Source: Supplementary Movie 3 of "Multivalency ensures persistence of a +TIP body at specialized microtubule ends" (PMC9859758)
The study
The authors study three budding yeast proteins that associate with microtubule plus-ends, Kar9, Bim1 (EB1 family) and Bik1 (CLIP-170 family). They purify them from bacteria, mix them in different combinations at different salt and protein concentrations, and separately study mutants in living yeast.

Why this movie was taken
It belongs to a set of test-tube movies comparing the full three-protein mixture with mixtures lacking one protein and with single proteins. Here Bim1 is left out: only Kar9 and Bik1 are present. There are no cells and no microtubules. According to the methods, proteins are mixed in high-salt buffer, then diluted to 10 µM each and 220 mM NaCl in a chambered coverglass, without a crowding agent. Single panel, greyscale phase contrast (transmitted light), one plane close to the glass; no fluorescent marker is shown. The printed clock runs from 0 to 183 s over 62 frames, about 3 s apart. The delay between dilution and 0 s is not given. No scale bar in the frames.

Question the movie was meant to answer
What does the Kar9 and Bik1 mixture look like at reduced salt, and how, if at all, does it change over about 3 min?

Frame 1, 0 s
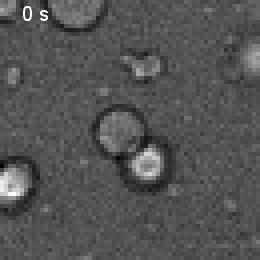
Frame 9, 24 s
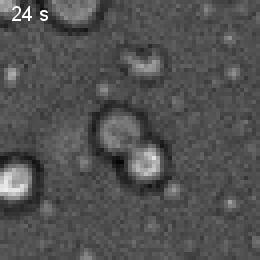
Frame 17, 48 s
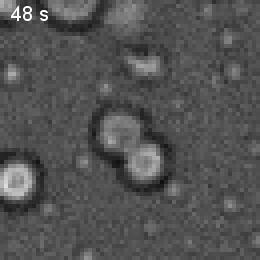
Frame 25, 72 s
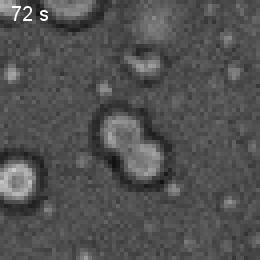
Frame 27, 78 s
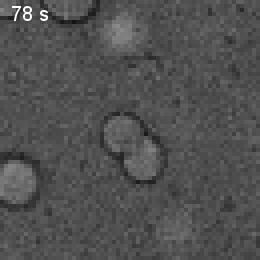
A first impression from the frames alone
Recently bright Kar9–Bik1 droplets dim and flatten until they match their older neighbours, as if they slowly wet the glass. Seen: at 0 s the left-hand droplet and the smaller partner have narrow, very bright centres and thick dark rims, while the larger partner is already broad and dim. By about 51 s the smaller partner has nearly the larger one's appearance, and its bright interior has widened inside an almost unchanged outer outline. The left-hand droplet is still brighter than the pair at 78 s but about equal to it by 141 s. Because these are comparisons within single frames, a global focus shift cannot explain all of the convergence. Inference: each landed condensate spreads into a flatter cap over tens of seconds to about two minutes, and its brightness marks time since landing. If so, wetting takes as long as fusion, and fusion times measured on glass partly report spreading. Phase-contrast brightness also includes lensing by curved drops, so height is not measured directly.

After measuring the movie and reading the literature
Bright protein droplets dim, probably by flattening
In this test-tube movie, both droplets that start much brighter than their neighbours fade over one to two minutes, and the only one standing alone also widens by about a tenth, as expected if it slowly spreads on the glass, although its height was never measured.

Both of the Kar9-Bik1 droplets that begin much brighter than their neighbours (2 of 2) lose that brightness over one to two minutes, while two initially dim droplets do not. The loss is real, not just focus. What is missing should be said first: droplet height was not measured, neither landing was filmed, and only one of the two bright droplets stands alone.

Focus drifts and is reset several times, so I compared frames with similar focus. From the first 9 s to 51-60 s, 90-99 s and about 170 s, the isolated left droplet falls from 152 to 95, 76 and 55 grey levels above background, and the smaller partner from 110 to 64, 47 and 45. The larger partner stays at 48-51 through 99 s, and an older droplet at the top edge goes from 22 to 32. Matching on specks and an immobile particle agrees. Rough decay times are 82+/-17 s and 61+/-12 s.

The outline is not fixed, as the first reader thought. The left droplet ends about 10% wider with an equally dark rim. In a bright-field simulation a sphere sagging into a 100-120 degree cap does this; protein loss would weaken the rim and sinking would not widen the droplet. Slow spreading is therefore the best account of that one droplet, about 60%. In the smaller partner it cannot be told from fusion.

Several measurements weaken this. Focus alone moves the rim almost as much as the growth. The older top droplet retracts and the larger partner narrows. With focus above the glass the simulation shows no dimming, and its phase-ring version dims less than observed. A droplet settling in view near 170 s stays about twice as bright as the left one for about 9 s, consistent with brightness marking recent arrival, but the movie ends.

No other movie gives a clean repeat (0 of 3). In the three-protein movie an arriving droplet dims within 12 s, mixed with sinking and focus jumps. In Kar9+Bim1 both core and rim fade.

Figure 1b prints stills in which the dimming is visible, but the passages I read do not mention it. Fusion times for Kar9+Bik1 are not plotted, so there is no published number to correct. Condensates slowly wetting glass are known, as is avoiding wetting in fusion assays. This is a likely new example of a familiar effect, to be settled by side views from landing on bare and coated glass.

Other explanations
1. Focus drift or refocusing alone: it causes the sharp step between 48 and 51 s, but not the whole effect, since G and T do not fall in matched frames. About 5%.
2. L only sinks towards the glass without flattening: in the bright-field simulation lowering a sphere 1 um can halve the core, with fixed radius and a rim that moves inward or stays put; L's rim moves outward, but with a focus uncertainty of similar size. About 17%.
3. Loss of protein or falling refractive index: halving the index step roughly halves rim depth; L's rim is steady. About 5%.
4. Coalescence or levelling: P is visibly fusing with G; L may have begun as a stacked or tilted pair. Strong for P, about 13% for L.
5. Uptake of small droplets: could widen L but should not dim it (inference).

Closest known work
Nearest: PMC10586374 (passages opened). Low-tension condensates wet common slides; Laf1-AK-Laf1 droplets were at 30+/-10 degrees on bare glass at about 10 min and kept spreading to complete wetting. Same: condensates slowly wetting glass. Left as new here: another protein pair, a one-to-two-minute time-scale, and dimming in label-free transmitted light.
PMC11480758 (passages opened): ELF3 condensates wet glass at 31+/-10 degrees; contact-line speed gives viscosity; fusion assays may need coated surfaces or tweezers to avoid wetting. Differs: AFM-made dry spots.
PMC11782662 (keyword passages opened): Bik1 condensates on PEG-silane glass; no spreading described in them.
PMC10663989 (title and abstract only): sessile-drop surface tension.

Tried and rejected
Speck contrast alone as focus index: not monotonic with focus. Fitted-circle apertures: unstable for P and G in blurred frames, replaced by fixed apertures. Movie 2 small droplet: core 51 to 36 over 234 s but rim also fades -18 to -2 with a changing background. Movie 1 arriving droplet: core 112 to 0 in 12 s while its fitted rim shrinks (44 to 36.5 display px) and focus and position jump, so sinking and focus cannot be separated from spreading. Late lander in this movie: raw brightness falls 160 to 56 in 12 s, but its ratio to L stays near 2.1 to 180 s and is 1.6 at 183 s, so most of that fall is focus. Simulation with focus above the glass: no dimming on flattening.

